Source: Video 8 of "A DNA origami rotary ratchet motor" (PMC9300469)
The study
The authors build a nanoscale rotary device from DNA origami. A 550-nm rotor arm pivots on a pedestal carrying a triangular platform with three obstacles. The pedestal is fixed to a glass coverslip; a function generator applies a non-rotating, single-axis alternating (AC) electric field through electrodes in the liquid. No cells are present.

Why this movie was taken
It is one example from tests of different AC field amplitudes. Left: raw TIRF fluorescence video of one particle; the bright spot comes from fluorescent dyes at the rotor arm tip, and a yellow cross marks its tracked position. The applied voltage is printed at top left; it was raised stepwise from 0 V to 60 V, then shut off. Right: cumulative angular displacement of the arm (degrees) against original frame number; vertical dashed lines every 2,000 frames divide the recording. Acquired at 250 frames per second, 12,000 frames, 48 s real time; every second frame was exported (8 ms apart). No scale bar.

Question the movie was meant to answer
Does the arm's rotation depend on the AC voltage, and if so, how?

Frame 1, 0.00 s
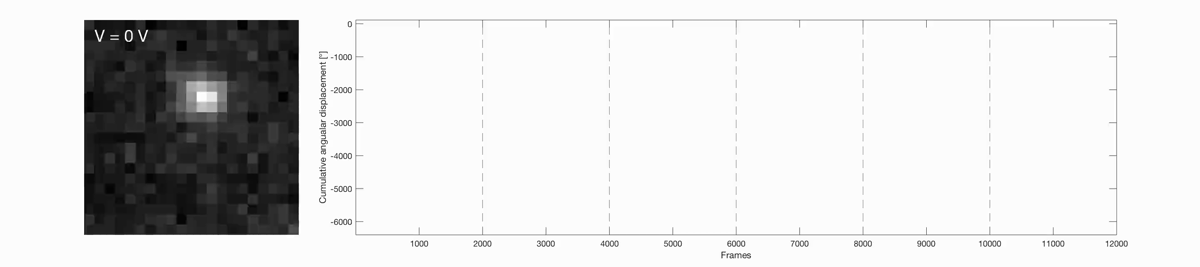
The system is a single DNA machine: a 550-nm rotor arm, built from bundled helices, pivots on a pedestal fixed to glass. Beneath the arm, a triangular platform carries three obstacles. Thermal collisions with water drive the arm, which should dwell in angular wells and occasionally hop out of one when a fluctuation carries it over the energy barrier. Without an energy input, these hops cannot favour one direction on average, however asymmetric the barriers.

The DNA's phosphate backbone is negatively charged, so an electric field can pull on the arm. A single-axis AC field reverses each half cycle and prescribes no sense of rotation. Sustained turning would therefore need the device to rectify its motion, as a Brownian ratchet does. In a similar DNA rotor, this happened when the field axis lay oblique to the rotor's own energy wells, so that each half cycle eased crossings in the same direction (PMC11066961). Raising the voltage tests how much drive this needs and whether stronger driving always helps.

At 0 V, the arm has only thermal energy. The dyes at its tip form one compact, diffraction-blurred spot, so the tip did not sweep widely during this brief exposure. That fits an arm resting in a well, but one frame cannot distinguish this from slow diffusion or sticking. The angular trace is still empty, so no rotation has been measured.

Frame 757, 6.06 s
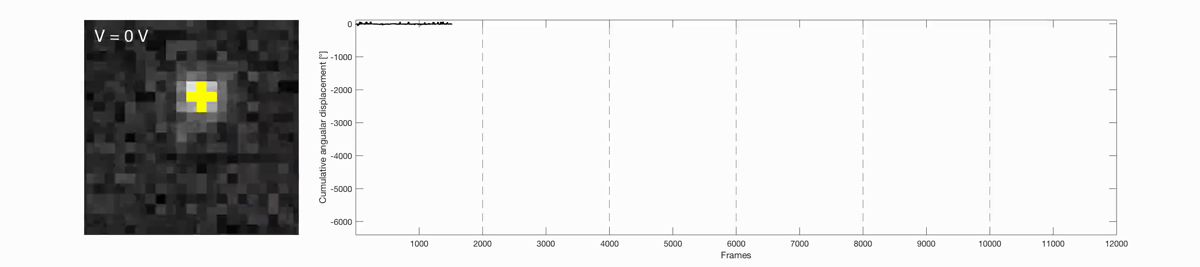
With no field, the arm stays trapped in one angular well: thermal kicks shake it but do not carry it to another lasting position. Over about 1,500 recorded frames, the cumulative angle stays near zero, with only small, brief excursions that return to baseline. The tip keeps to the same side of its pivot, mostly within about 20° of one angle; now and then it swings aside by 40-60° and comes straight back.

This makes slow free diffusion, left open earlier, unlikely. By a rough estimate of drag in water, an unhindered arm of this length should randomise its angle in well under a second. Something is holding it, probably the platform and its obstacles, with barriers well above thermal energy so that escapes are rare on this timescale. The larger one-sided excursions exceed localisation error, so the arm is loosely held, although partial sticking to the platform or glass remains possible. Whether the field can release the arm will help separate these explanations. For now, this stretch is the undriven baseline: no net rotation.

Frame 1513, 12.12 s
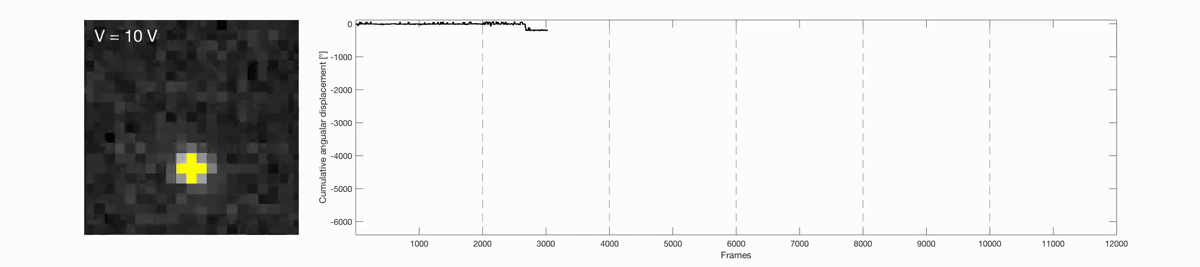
The weakly driven arm has escaped its well once and become trapped again on the far side of its pivot. When the field came on at 10 V near frame 2,000, the arm first rocked to one side and back about five times a second, more than it ever did at 0 V, but stayed in its well. After about 2.7 s, near frame 2,700, the cumulative angle dropped by just under 200° and the tip settled on the opposite side, where the trace stayed flat.

This hop makes permanent sticking unlikely, though a transient attachment that broke could look similar. The delay suggests thermally activated escape: 10 V probably tilts the barriers without removing them, so the arm still waits for a favourable kick. One hop cannot show that the field caused it; a second particle filmed in the same test (the study's Video 7) hopped even at 0 V.

The step is half a turn, not the 120° expected if each obstacle bounded its own well. That points to two resting angles about 180° apart, as a related DNA rotor also showed (PMC11066961). There is still no sustained rotation, and one step does not establish a directional bias.

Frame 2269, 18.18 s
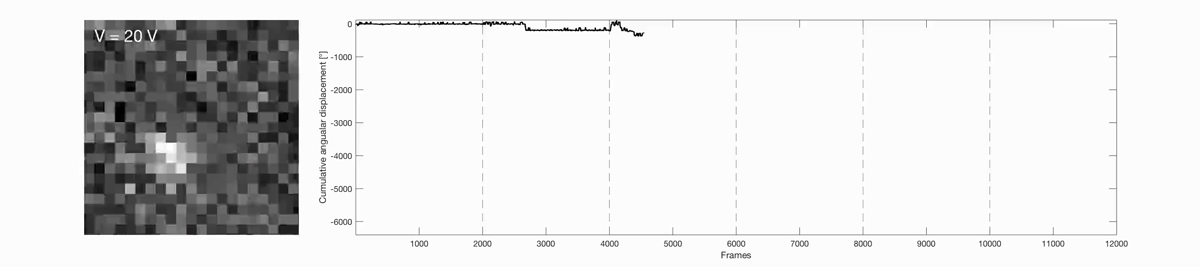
Stronger driving has made the arm hop between its two wells more often, and in both directions. For the rest of the 10 V step it stayed in its second well, with small excursions while the cumulative angle held near -200°. Soon after 20 V was applied near frame 4,000, the arm swung half a turn back to its starting well. About 0.6 s later it returned to the second well, and it was still there at the end of this stretch.

Two crossings in 2 s, against one in 8 s at 10 V, fit a field that lowers effective barriers by tilting the landscape back and forth. Revisiting both earlier angles favours reproducible wells over random sticking. Between hops the tip also swings to either side of the well about five times a second, which probably follows the alternating field.

The trace slips further to about -350°, but this is probably a counting error rather than a third well: the tip briefly went unlocalised as the trace fell, and it occupies the same side of the pivot before and after. The tip signal is now dim and unlocalised, perhaps from dye fluctuation or the tip moving out of the evanescent field.

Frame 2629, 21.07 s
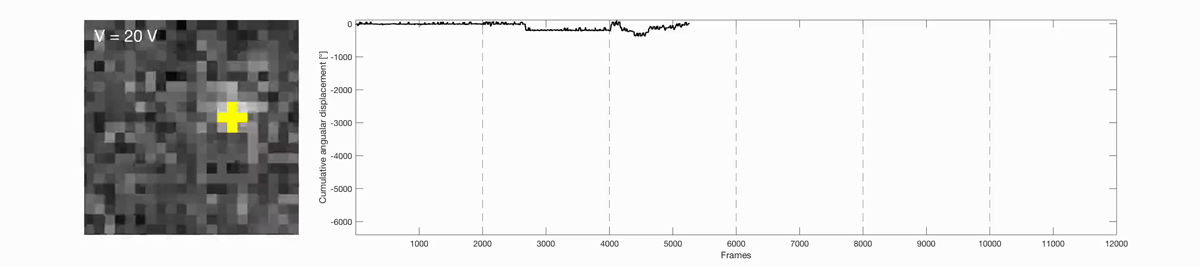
At 20 V the field shakes the arm inside a well far more than it turns it. Soon after the last note the arm hopped half a turn back to its starting well, at about 18.5 s, and then stayed there for the remaining 2.5 s. Within that well its tip swung to and fro over roughly 80-90°, about five times a second, with only a rare wider reach.

Swings this regular are not what random thermal hopping gives. They are almost absent at 0 V and their timing is steady, so they most probably show the charged arm following the alternating field. The less flat trace at 20 V is therefore mainly driven rocking, not frequent barrier crossing.

The cumulative angle climbs from about -350° to -100° with the hop, then creeps to about 0° while the tip stays in one well. The creep is probably the trace recovering from its earlier slip, and its end near zero agrees with the arm being back where it began. There is still no net turning. The tip is tracked again, so its earlier dimming was not permanent bleaching.

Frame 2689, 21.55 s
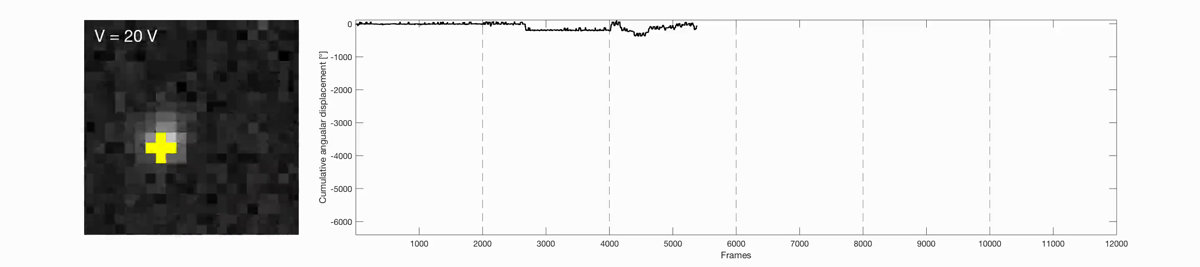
The arm has crossed to the opposite well again: one half-turn hop, not a roaming tour of the circle. For most of this half second its tip was still in the starting well, swinging between its two ends and then pausing in the middle. Within 80 ms it appeared on the far side of the pivot, stayed for at least two samples, and then swung to one end of that well. The cumulative angle fell from near zero to about -100°, less than the half turn the tip made, so the trace probably under-counts this hop.

This fits 20 V lowering the barriers without abolishing them: the field rocks the arm in one well for many cycles, and only occasionally does a swing carry it across. Counting from the start of this voltage step, crossings have gone both ways, so a directional bias has not yet appeared.

The tip stood out from background better on the far side than in the starting well. The arm may tilt, bringing its dyes deeper into the evanescent field on one side, although dye blinking could do the same.

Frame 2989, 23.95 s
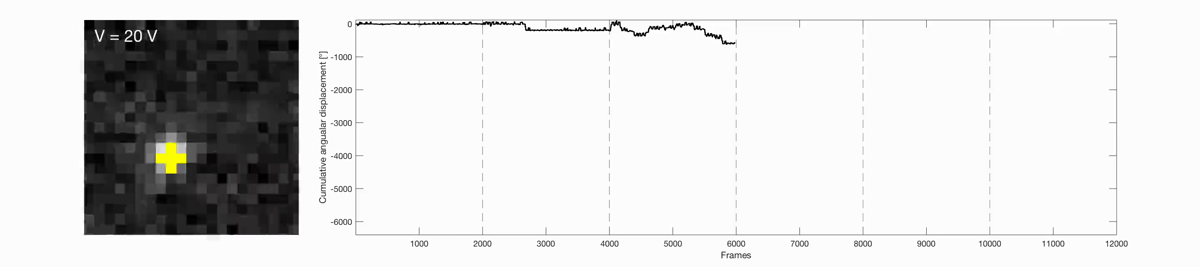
The arm has now hopped twice the same way, the first hint of a directional bias. It left the far well for its starting well at about 22.05 s and crossed back at about 23.1 s. The cumulative angle fell at both hops, so together they make one complete turn rather than a swing there and back. The trace falls further than that, from about -100° to -600°, but the tip ends in the well where this stretch began, so part of the drop is probably counting error.

Between the hops the arm rocked at the same five swings a second. Then, for about half a second before the end, it sat quietly near the middle of the far well, and the trace levelled off near -600°.

Stepwise descent is what a ratchet would produce if the alternating tilt let the arm cross more easily in one direction while thermal kicks still set when it crosses. But this is only two hops, and an unbiased hopper would make both in the same direction half the time. The next voltage step will test whether the bias persists.

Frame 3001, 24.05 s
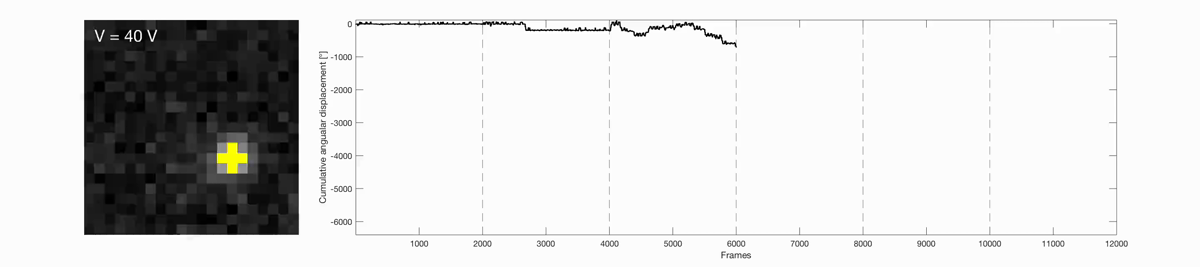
The arm has resumed rocking in the far well just as the drive doubled to 40 V near frame 6,000; it has not yet left the well. In under 0.1 s its tip swung from one side of the well to the other, through roughly 110°, and the cumulative angle slipped from about -600° toward -700°.

The size is close to the 120° spacing of the obstacles, but so is the swing the arm already made within one well at 20 V, and the tip ends near a position it visited then. A half-cycle push by the stronger field is therefore the simplest reading. A crossing should have carried the tip to the opposite well, half a turn away, as earlier hops did.

The change of voltage and the start of the swing coincide to within a frame or two of this sampling. A stronger field should tilt the landscape further and make escapes more frequent, but one swing cannot show that; it needs a sustained descent at 40 V.

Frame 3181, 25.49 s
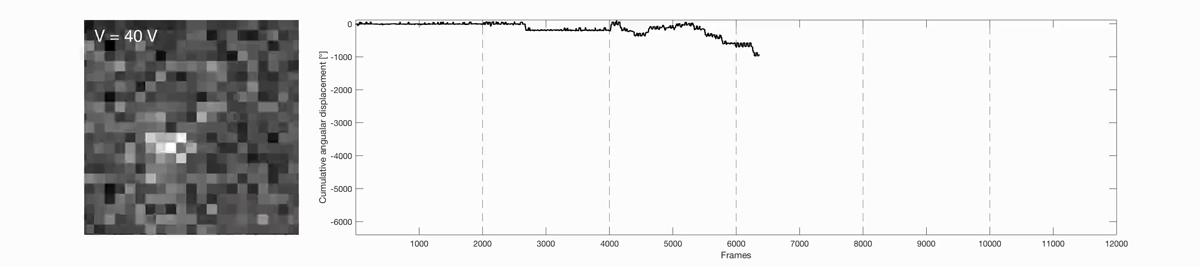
The 40 V field first rocks the arm without advancing it, then the arm makes one complete turn in its earlier direction and starts rocking again. For about a second the tip alternated between the same two positions in the far well, roughly 100° apart, about five times a second, while the cumulative angle moved to and fro between about -600° and -700°. These are idle cycles: the field swings the arm out and back and it stays in the same well.

At about 25 s one swing carried on instead of returning. The tip passed right round the side of its starting well and was back in the far well within roughly a quarter of a second, about one swing period. The cumulative angle fell to about -950°, close to the expected 360° in all, and the rocking resumed at the positions held before.

So the same tilting can give either an idle swing or a full turn, and rectification needs only the turns to be biased. One more turn in the established direction strengthens the bias but does not yet establish it.

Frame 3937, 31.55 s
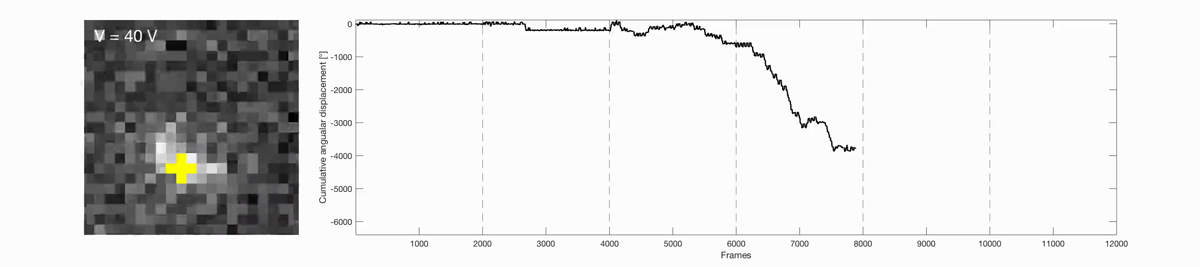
At 40 V the arm now turns persistently in one direction: the alternating field, which carries no sense of rotation itself, is being rectified. The cumulative angle ran from about -950° to -3100° in under 3 s, roughly six turns. With about five field cycles a second, that is a full turn in a little under half of the cycles; the rest were mostly idle swings, seen as small steps back along the way.

The angle then recovered about 200°, stalled near -3000° for over a second, fell about two and a half more turns in well under a second, and stalled again near -3800°. Roughly nine turns since the voltage rose would be very unlikely for an unbiased hopper, so the bias I treated as tentative now looks real.

The stalls are not a motionless arm. In the first the tip went back half a turn to the starting well, rocked there for about 0.6 s, then crossed to the far well and rocked again; in the second it again rocked in both wells in turn. The field was still working the arm, but its swings returned or cancelled, as expected if thermal kicks decide which ones carry on. During the latest stall the tip alternates between the two ends of the far well, which spreads its signal along an arc.

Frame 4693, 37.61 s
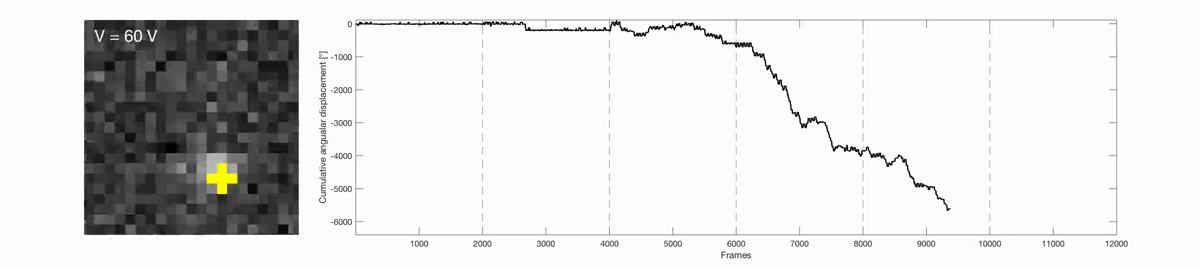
At 60 V the arm keeps turning in its established direction, but no faster than at 40 V. Since the voltage rose near frame 8,000, the cumulative angle has fallen from about -3850° to about -5600°, roughly five turns in 5.6 s, against nearly nine turns in the 8 s at 40 V. The bias survives the stronger field, which further supports rectification.

Most field cycles are now idle. For long stretches, including about 1.7 s before 34.2 s and over a second near -5000°, the tip swings regularly between the same two ends of the far well, about five times a second. Turns come in short bursts between, about two and a half in roughly a second and then nearly two more. The trace also shows a slow backward climb of most of a turn before the first burst, but the tip kept swinging between its usual positions throughout, so this is probably a counting error.

A field strong enough to pull the arm to one side and then back along the same path would do this: the field dominates the landscape and rectification weakens. A related DNA rotor likewise lost speed beyond an optimal amplitude (PMC11066961). With bursts this irregular in a single particle, the two rates cannot be told apart securely, so this hints at an optimum or plateau without establishing one.

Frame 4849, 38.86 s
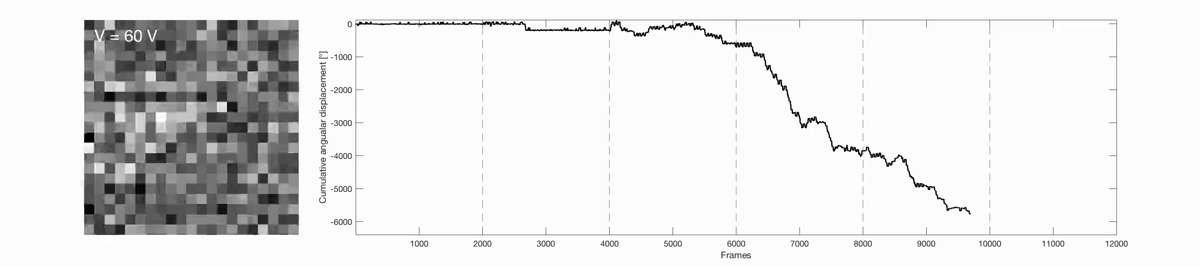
The arm is rocking without advancing at 60 V: for over a second the strongest drive in this test produces only idle cycles. The cumulative angle hovered near -5600°, but the tip did not rest. It alternated between the two ends of the far well, about 95° apart and about five times a second, as in the idle cycles seen earlier at 40 and 60 V.

This is not an arm stuck to the platform, since it answers the field on every cycle sampled. Nor is it simply waiting in a well for a thermal kick, because the field moves it through a large arc each half cycle. More probably each push ends before the arm passes the point from which it would continue round, and the reversed push brings it back the same way.

Right at the end the angle slips to about -5750°, in the established direction. The tip is by then too dim to localise, and its last marked positions were the usual two, so I would not count this as an advance.

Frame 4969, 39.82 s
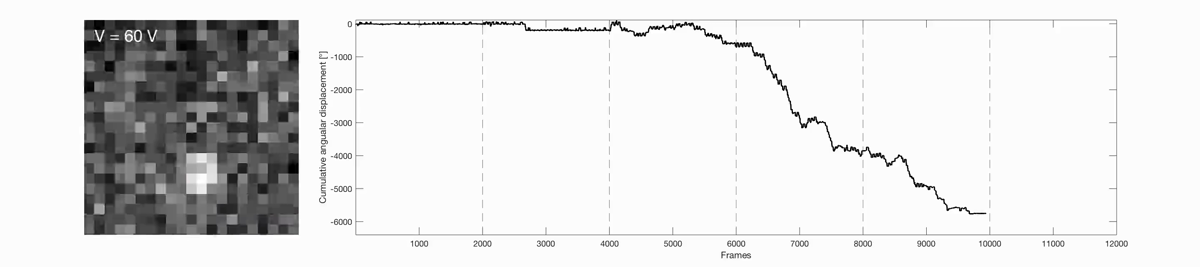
The arm has stopped rocking and settled in the middle of the far well, although the label still reads 60 V. For the first 0.2 s or so its tip kept swinging between the two ends of the well. From about 39.1 s it stayed near the well's centre, at the angle where it rested at 10 V, apart from one brief swing to the side.

At 40 and 60 V the field had moved the arm almost every cycle, so a sudden end to the rocking suggests that the drive itself stopped about 0.9 s before the label changes. A second particle from the same test (the study's Video 7), which rocked in step with this one throughout, stopped at the same moment. Sticking of one arm would not stop both. The quiet stretch is therefore probably undriven and should not count against 60 V.

The cumulative angle stays near -5750°, but no positions are marked here, so its flatness reflects missing data. The step from -5600° is doubtful for the same reason, because the tip is in the well it already occupied.

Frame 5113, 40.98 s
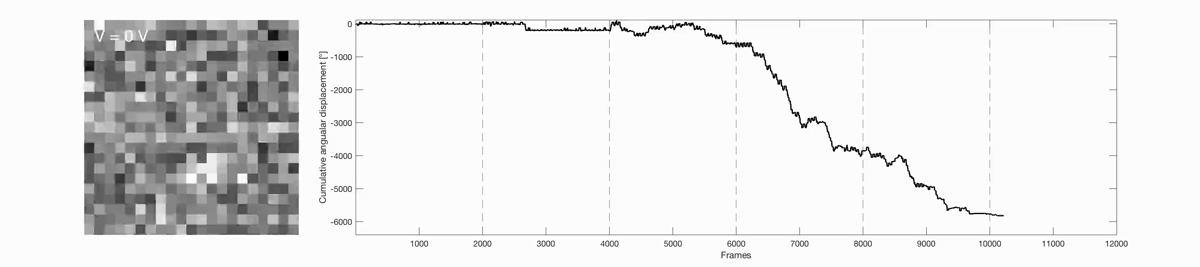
The arm does not change as the label turns to 0 V near frame 10,000: the tip remains at the centre of the well it already occupied, on the far side of its pivot from where it began. It makes no visible swing to the other well and shows none of the five-per-second rocking that marked the drive.

Since the rocking had ended about 0.9 s before this label, the lack of any change now supports the view that the field was already off. What stopped with the rocking is then informative: without the alternating tilt, the full barriers return and leave only thermal kicks, which rarely freed the arm at 0 V earlier. A longer quiet stretch would be stronger evidence.

The cumulative angle creeps from about -5750° to -5830°. That smooth creep is probably not residual turning: the tip is dim and was marked in only one of these frames, so the trace may be bridging missed positions.

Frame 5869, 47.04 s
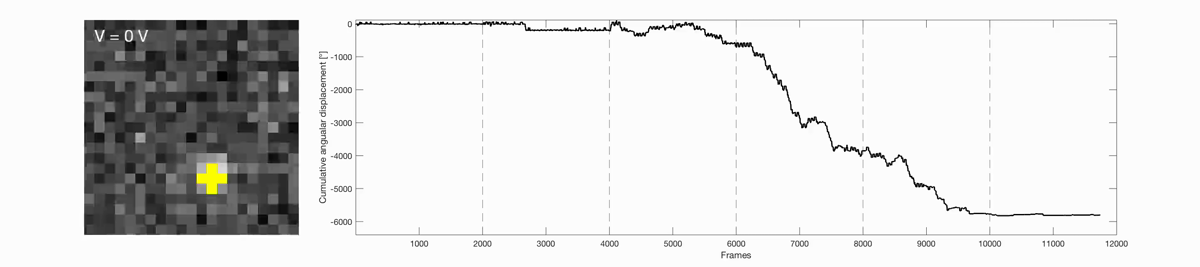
Without the field, the arm has made no net progress for about 8 s since its rocking ended, resting in the well it occupied then. Whenever the tip stands out it lies near the centre of that well, and the cumulative angle remains near -5800°. The earlier creep to -5830° has partly reversed, confirming that it was not residual turning.

This outlasts every interval without net advance at 40 or 60 V, which lasted no more than about two seconds. More tellingly, the driven stalls were filled with regular rocking and this stretch has none. The arm was moving with the field until just before, so both the swings and the turning need the alternating drive: thermal kicks alone rarely lift the arm over the restored barriers. Sticking after the drive ended remains possible. The trace is smoother than in the first 0 V period, but most positions are missing, so it cannot show tighter binding.

Across the steps, this particle was trapped at 0 V, hopped half a turn once at 10 V, hopped both ways at 20 V with a late net turn, and turned persistently at 40 and 60 V, with no gain at the highest voltage.

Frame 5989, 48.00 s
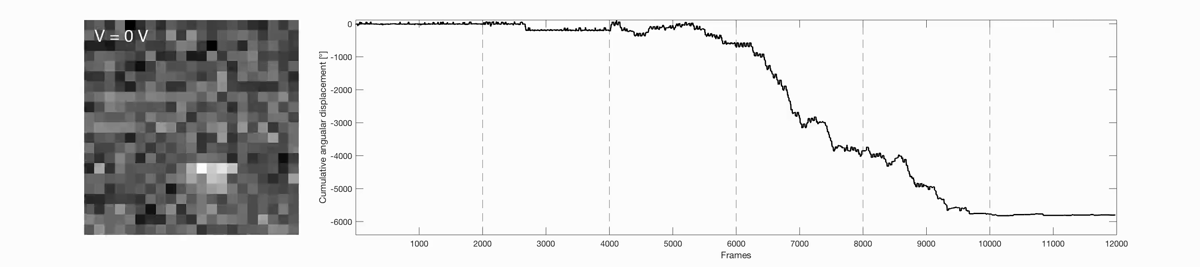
The arm ends the recording still held in the same well, with no net rotation through the full 8 s labelled 0 V. The tip reappears near the well's centre whenever it stands out, and the cumulative angle stays near -5800°. Its small shifts are no larger than the noise, so they do not show the arm moving. The tip is faint and only intermittently marked, probably because some dyes have bleached, so the flat trace cannot distinguish a quiet arm from small missed movements.

The trace thus puts the arm about 16 turns from its start, nearly all gained at 40 and 60 V. The tip, however, finishes in the well opposite the one where it began, which requires a half-integer total such as 15.5 or 16.5 turns, so the count carries an error of at least about half a turn. It made about nine turns in 8 s at 40 V but only about five in roughly 7 s of driving at 60 V, so more voltage did not mean more speed here. Idle rocking, in which the field swings the arm out and back in one well, accounts for much of the lost time. Voltages were applied only in rising order, so amplitude cannot be separated from ageing of the device.

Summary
A charged DNA rotor arm, jostled by thermal collisions, sits in one of two angular wells about half a turn apart, although the platform carries three obstacles. The AC field tilts this landscape back and forth but specifies no direction. The arm answers by rocking about 90-100° within a well, about five times a second. Turning one way requires some of these swings to carry on past the barrier in a preferred direction, as in a rocked Brownian ratchet.

At 0 V (0–8 s), the arm jittered in one well. At 10 V (8–16 s), it made one half-turn hop, at about 10.7 s. At 20 V (16–24 s), it rocked and hopped between the two wells both ways; its last hops made a turn in the negative direction. At 40 V (24–32 s), after about a second of rocking, it turned persistently by about nine turns, interrupted by rocking and half-turn hops back. At 60 V (from 32 s), it made about five more, with many idle swings. Rocking ended at about 39.1 s, probably because the drive stopped before the label changed at 40 s. The arm then stayed in the well opposite its starting one, near -5800°, about 16 turns from its start give or take half a turn or more.

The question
The movie answers this partly. This arm's motion depends on voltage in two ways. Rocking grows: it was near absent at 0 V, weak at 10 V, clear at 20 V and dominant at 40 and 60 V. Directed turning was absent at 0 V, unproven at 10 and 20 V, and strong at 40 V. Net progress is not proportional, falling from about 1.1 turns per second at 40 V to about 0.75 at 60 V while driven. The 21.07 s frame shows almost no net displacement at 20 V; the 25.49 s and 38.86 s traces span the sustained descent at 40 and 60 V; the 48.00 s trace compares all steps. A second particle that rocked in step under the same drive (the study's Video 7) also turned most at 40 V and less at 60 V. An optimum remains uncertain, because voltage only rose and the dyes faded.

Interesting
1. The arm swung on nearly every field cycle during long stretches at 60 V yet gained less than at 40 V. A field that dominates the wells may pull the arm out and back along one path, weakening rectification; the study's own simulation (Video 11) and a related rotor (PMC11066961) lose progress at excess amplitude. Ageing could also explain it. Confidence is moderate. Randomised voltage orders, with repeated returns to 40 V, would separate these.

2. The arm stopped rocking at about 39.1 s, at the same moment as the second particle, while the label still read 60 V. An early end of the drive is likely; sticking of a single arm is not. Confidence is fairly high. A recorded field waveform alongside the images would settle it and set the true length of the 60 V step.

3. The arm kept one direction from 40 to 60 V, although the field has no handedness, while the second particle turned the opposite way under the same drive. So the sign belongs to the device and how it lies relative to the field axis, not to the field. The bias is fairly secure, its exact origin is not. Rotating the field axis around the same particle would show whether direction changes.

